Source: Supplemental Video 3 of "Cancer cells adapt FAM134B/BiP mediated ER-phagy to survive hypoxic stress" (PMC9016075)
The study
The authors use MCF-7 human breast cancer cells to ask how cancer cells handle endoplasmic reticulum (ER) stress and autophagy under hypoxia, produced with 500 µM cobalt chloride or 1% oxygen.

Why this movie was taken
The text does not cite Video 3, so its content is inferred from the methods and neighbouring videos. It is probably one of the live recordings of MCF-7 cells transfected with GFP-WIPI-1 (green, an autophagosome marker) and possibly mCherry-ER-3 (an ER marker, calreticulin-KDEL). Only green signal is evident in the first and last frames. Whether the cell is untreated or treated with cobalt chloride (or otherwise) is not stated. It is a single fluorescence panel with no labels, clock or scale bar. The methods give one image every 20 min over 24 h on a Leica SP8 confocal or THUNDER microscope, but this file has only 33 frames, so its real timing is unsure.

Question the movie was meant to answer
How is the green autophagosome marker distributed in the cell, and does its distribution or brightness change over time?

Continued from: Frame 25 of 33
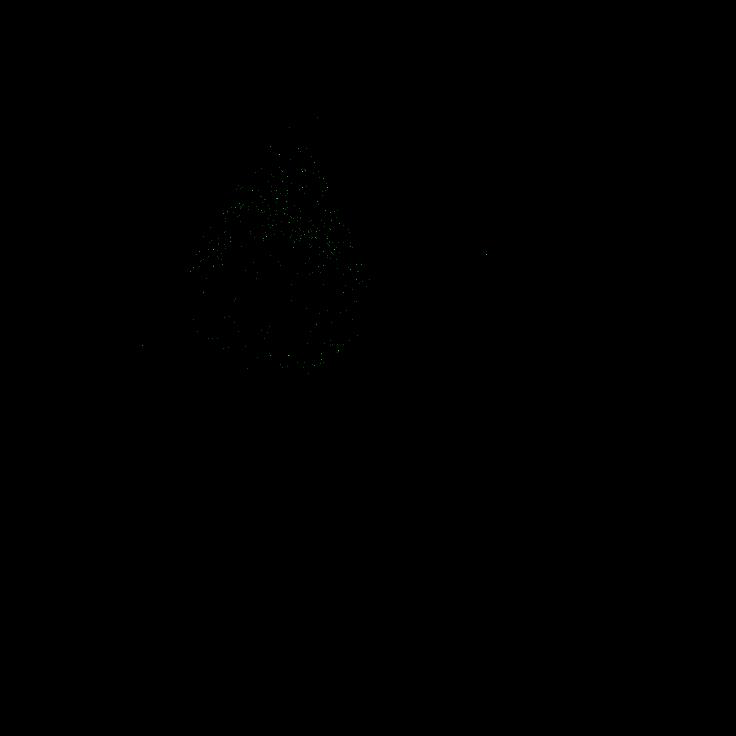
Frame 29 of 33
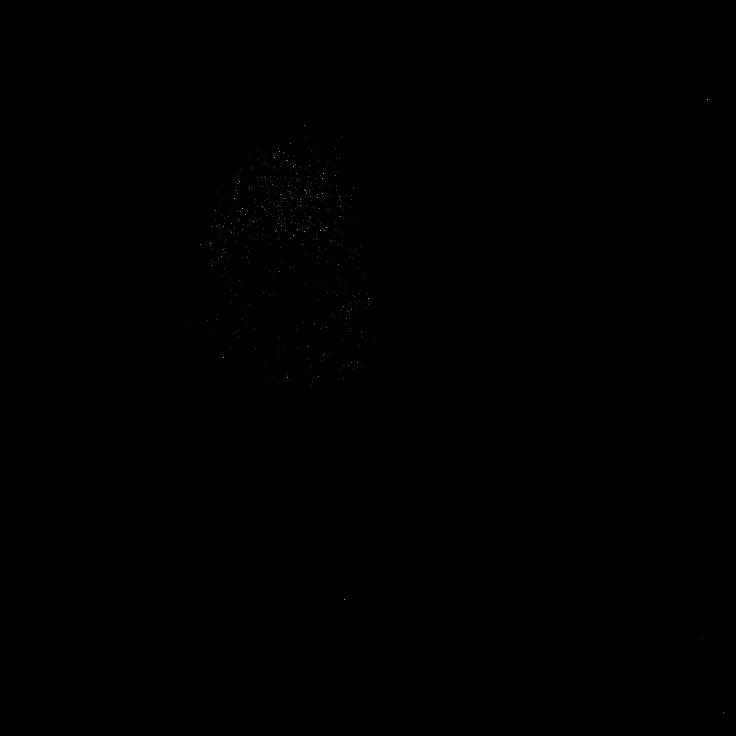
The cell forms another brief, compact WIPI-1 spot, the clearest punctum since the one noted at frame 17. It lights up in the lobe a little way off the nuclear edge, roughly a tenth as wide as the nucleus, and is absent from the frames on either side. That size suits one autophagosome or a tight group of phagophores, where local PI3P would hold WIPI-1 until it is turned over. The cytosol is dimmer when the spot appears and recovers once it is gone, so a focal shift that briefly caught an existing vesicle is also possible. The spot stands out despite the weak signal, so bright puncta remain detectable and only faint ones are likely to be missed.

WIPI-1 then spreads loosely through the lobe, which changes from pointed to broad and rounded and becomes more strongly labelled, while the nucleus stays dim. Cytoplasm probably refills the lobe as it protrudes. The cell remains intact, with clustering still episodic rather than building up.

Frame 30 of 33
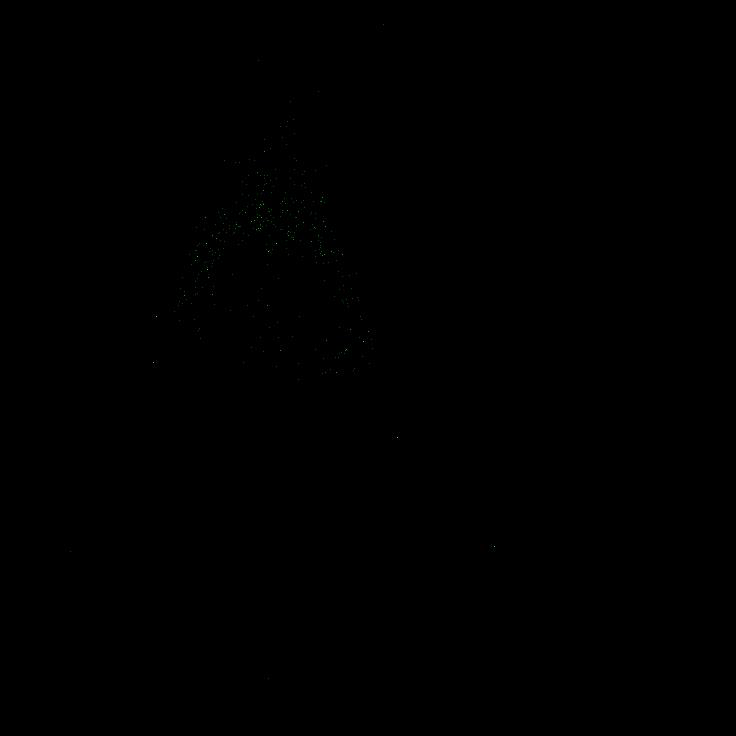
The cell draws its lobe back to a narrow point and widens at the nuclear end, so the refilling suggested at the last frame was short-lived. WIPI-1 no longer fills a broad lobe. It now forms an arch over the lobe side of the nucleus and thins along both flanks, tracing a roughly triangular cell around a wide, dim nuclear region. Fluctuating protrusion and contraction would explain this, with cytoplasm spreading around the nucleus as the lobe narrows. A focal plane nearer the nucleus's widest level would also enlarge the dim area, and the weaker signal overall leaves that open.

A small, loose WIPI-1 patch sits at the crown of the arch, against the nuclear edge where clusters have formed before. It could mark PI3P-bearing membrane, but it is neither compact nor much brighter than the cytoplasm beside it, so thicker cytoplasm is as likely. The outline remains continuous on the lobe side, with no blebbing.

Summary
This single MCF-7 cell probably expresses GFP-WIPI-1, which in other work moves from cytosol to PI3P-bearing membranes as autophagosomes begin to form. At frame 1 the marker is mostly cytosolic, sparse in the nucleus, and the cell is spread with two processes. By frame 5 the cell has withdrawn both processes, and WIPI-1 gathers into compact clusters on the lobe side of the nucleus. Clustered signal halves at frame 6 and doubles again at frame 7, back to about the frame 5 total. At frame 8 the largest cluster breaks up beside two WIPI-1-excluding compartments, and broad clusters are lost by frame 9. A further cluster forms at frame 10 and disperses by frame 13. Small compact spots appear for single frames at 7, 9, 15 and 26. After frame 30 a small spot lights up beside the nucleus at frame 31 and a broader patch in the lobe at frame 32, and neither is evident at frame 33. The cell keeps pushing out and withdrawing its lobe to the end, without blebbing. Total signal falls to about 2% of its start, probably mainly through bleaching and focus changes, though marker degradation is possible. Real times are unknown because the file has no clock and an uncertain interval.

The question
The movie answers this partly. WIPI-1 is mainly cytoplasmic and sparse in the nucleus (frame 1), and part of it collects episodically into clusters beside the nucleus and in the lobe (frames 3–8, again at 10–12). Clustering does not build up. Afterwards the marker is diffuse apart from brief spots, which are candidates for phagophores or autophagosomes. Brightness clearly declines (compare frames 1, 8, 21 and 30), but the partial recovery after frame 21 suggests that focus matters, so the decline cannot be read as less autophagy. The cell in Supplemental Video 4, filmed in the same format, also fades, to about an eighth, yet shows many discrete round puncta from first frame to last. This cell is therefore puncta-poor by comparison, but neither treatment is stated. With weak late signal and one cell, the movie cannot show autophagic flux or a hypoxia effect.

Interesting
1. WIPI-1 clusters recur on the lobe side of the nucleus. This could be a preferred PI3P site near ER, Golgi or endosomes, or simply thick cytoplasm gathering membranes. In other cells large perinuclear WIPI-1 structures occur when autophagy is induced (PMC3543385). I am moderately sure of the recurrence, unsure of the cause. Image z-stacks with ER, Golgi and LC3 markers, a VPS34 inhibitor and a PI3P-binding mutant of WIPI-1.

2. The cell holds two round compartments that exclude WIPI-1 at frames 8–10, then a single one about a third wider at frames 11–12, fainter at 13, so they may have fused. They could be vacuoles, swollen endolysosomes or lipid droplets; dilated ER is less likely if they resemble a round compartment in Supplemental Video 6 that also excludes the presumed ER marker. I am fairly sure they exist, unsure what they are. Test with LysoTracker, dextran, BODIPY and the ER marker.

3. The cell loses its processes before its strongest clustering (frames 1–7) and stays more compact. Stress or phototoxicity might drive both, or contraction might crowd membranes together. The order is clear, but the link is speculative. Compare many treated and untreated cells at lower light dose, with a membrane marker and contractility inhibitors.

